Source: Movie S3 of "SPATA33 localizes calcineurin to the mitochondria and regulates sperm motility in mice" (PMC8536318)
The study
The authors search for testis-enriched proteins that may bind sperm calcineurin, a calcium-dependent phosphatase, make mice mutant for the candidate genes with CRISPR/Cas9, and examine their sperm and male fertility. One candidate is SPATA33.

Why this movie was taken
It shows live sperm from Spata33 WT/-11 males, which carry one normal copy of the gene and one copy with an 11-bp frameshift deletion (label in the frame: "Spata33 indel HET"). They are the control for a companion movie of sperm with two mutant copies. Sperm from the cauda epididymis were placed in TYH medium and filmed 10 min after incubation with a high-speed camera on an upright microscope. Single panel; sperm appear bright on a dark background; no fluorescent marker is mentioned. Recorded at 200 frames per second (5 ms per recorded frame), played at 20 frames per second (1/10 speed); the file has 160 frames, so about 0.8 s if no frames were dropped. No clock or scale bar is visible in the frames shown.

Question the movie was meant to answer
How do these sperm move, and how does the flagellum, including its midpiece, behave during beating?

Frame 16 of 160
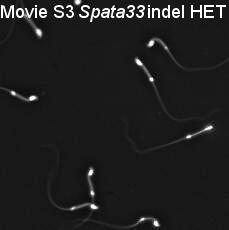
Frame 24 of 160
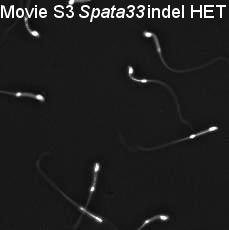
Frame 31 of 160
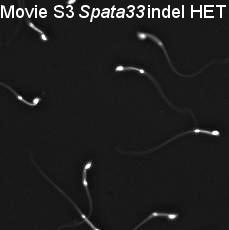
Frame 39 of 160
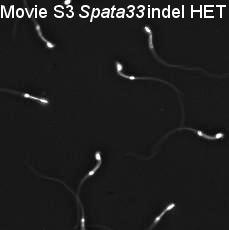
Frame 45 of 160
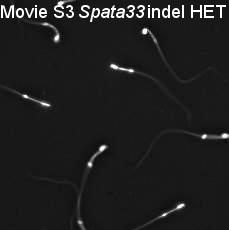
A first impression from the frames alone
The favoured side of the midpiece hook alternates about every 0.2 s, suggesting a slow roll of one turn per several beats. Frames: the lower central sperm hooks one way at about 35-95 ms, the other way at 200-365 ms, the first way at 415-505 ms, and the other way again from about 605 ms. The group centres are roughly 0.2 s apart, and straight or narrow-headed phases occur between some groups. Inference: an intrinsically unequal beat in a cell that rolls half a turn about every 0.2 s, so a full turn takes about 0.4 s or some eight beats. Consequence: a permanently curved midpiece in a cell rolling at this pace would also seem to change side every 0.2 s or so. That is close to the slow side changes noted for the two-mutant-copy sperm, so those need not be active bending.

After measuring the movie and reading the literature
Sperm midpiece bend switches sides by rolling over
In this film the strong bend of a mouse sperm's midpiece switches sides on screen about every 0.2 s because the cell rolls over, head included; in five measured stiff-midpiece mutant sperm the lasting curve also changes side on screen only together with the head.

What could not be tested comes first. These flat bright-head films do not show which way a sperm turns, so "one full turn in 0.4 s" remains inference; published work disagrees on whether mouse sperm roll onward or back and forth. In mutant sperm the check in straight-midpiece frames is impossible, because the midpiece stays curved.

A mouse sperm head is a flat hook, so when the cell rolls over the hook tip points to the other side on screen. That tests the first reader's idea.

The observation is real. In the lower central sperm, three strong bends to one side are followed by four to the other, three to the first and four to the other, with group centres 175 to 225 ms apart and about 18 beats per second. The left-edge sperm does the same less regularly.

The head turns with it. The hook tip changes side at frames 34, 79 and 117. In near-straight frames, tip side and favoured bend side correlate at -0.93, and at -0.59 to -0.71 in three more cells, although 9 to 28% of those frames disagree. At 30 of 31 bend peaks in three cells the midpiece bends away from the hook; the exception is edge-on. A switched bias under an unchanged head was not seen in this film.

In four other films, 9 of 9 kept cells agree in sign, one not significantly (S1 T). Two long tracks with overlapping heads, S1 M and S4 LL, disagree in part and are unresolved.

Five of six long-tracked mutant sperm, from two alleles with one film each, hold an anti-hook curve whenever the head face is clear, and the curve changes side on screen with the head. So the first reader's warning is supported for those five: slow side changes need not be active bending. Why the curve is held is untested, and one control sperm was nearly as one-sided.

The paper speaks of an inflexible midpiece. Fig. 2E draws one mutant beat with the tails all away from the hook, undiscussed, and a heterozygote bending both ways, which tempers the control bias.

The principle is known: Babcock and colleagues showed in 2014 that head side sets the beat bias in mouse sperm and that rolling reverses it, including cells that keep one side for several beats. What is left is its application to SPATA33-mutant sperm. The earlier calcineurin knockout paper, unread here, may already give the bend side.

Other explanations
1) The bias itself switches with the same head face up (the stated refuter). Not seen in 31 beats of 3 cells except one edge-on frame. S4 LL frames 55-80 and parts of S1 M look like this, but with overlapping heads. About 0.03.
2) Bent neck contaminates the head measure. Against, in the main movie: near-straight frames still give -0.59 to -0.93 and the tip curl is visible in the montage. In mutants this control could not be run; by geometry a bent neck in the blob should push the correlation positive, the opposite of what is seen (inference). About 0.04 main movie, 0.1 mutants.
3) One-way rotation or roll and counter-roll: not separable here. Babcock 2014 favours counter-clockwise productive rolls, Muschol 2018 strict alternation. About 0.5 each.
4) Tracking or frame artefact: overlays follow the lower central and left-edge cells and sampled mutant cells. About 0.02.
5) Active slow side change in mutants: not seen in 5 cells; S4 LL unresolved. About 0.08.

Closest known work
Nearest: PMC4354980 (Babcock 2014, opened). Same: in free mouse sperm head sidedness sets the bias of the asymmetric beat, rolling reverses it, waveforms look linear at the transition, and some cells keep one side for several beats. Different: wild type only; rolling mostly tied to each beat rather than every 3-4 beats. This covers the control-sperm finding; left as new is only its application to SPATA33-mutant sperm.
PMC6023239 (Muschol 2018, passages opened). Same: mouse sperm roll. Different: holography, alternating roll direction.
PMC7136151 (KIF9, passages opened). Same: hook-referenced one-sided bending in a mutant. Different: pro-hook; controls bend to both sides.
PMC12722626 (FK506, passages opened). Same: rigid midpiece on calcineurin inhibition. Different: no bend side in passages read.
PMC5095606 (Slc22a14, passages opened). Hairpin bending partly from swelling; unrelated.
The Ppp3cc/Ppp3r2 knockout paper (source ref. 5) did not appear in my searches and is unchecked; it may report the bend side.

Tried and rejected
Against or weak:
- S1 T: r = -0.32, shift p = 0.12, noisy head flips.
- S4 LL and S1 M: partly same-sided, left out for overlapping heads without an overlay check.
- Control cells spend 5-32% of clear-face frames on the pro-hook side.
- One S5 control cell is 95% anti-hook (5th percentile +2 deg), so lack of reversal does not cleanly separate mutants from controls; I dropped the claim that mutants lose the reverse bend.
- Head width and length moments were noisy.
- First seeds for two cells failed at the border; the upper-left cell was lost in the title and bottom-right was not head-scored.
- Mutant spectral peaks (5-16 Hz) discarded: almost no oscillation.
- Few flips per cell make the circular-shift test weak. Roll direction was not measurable.

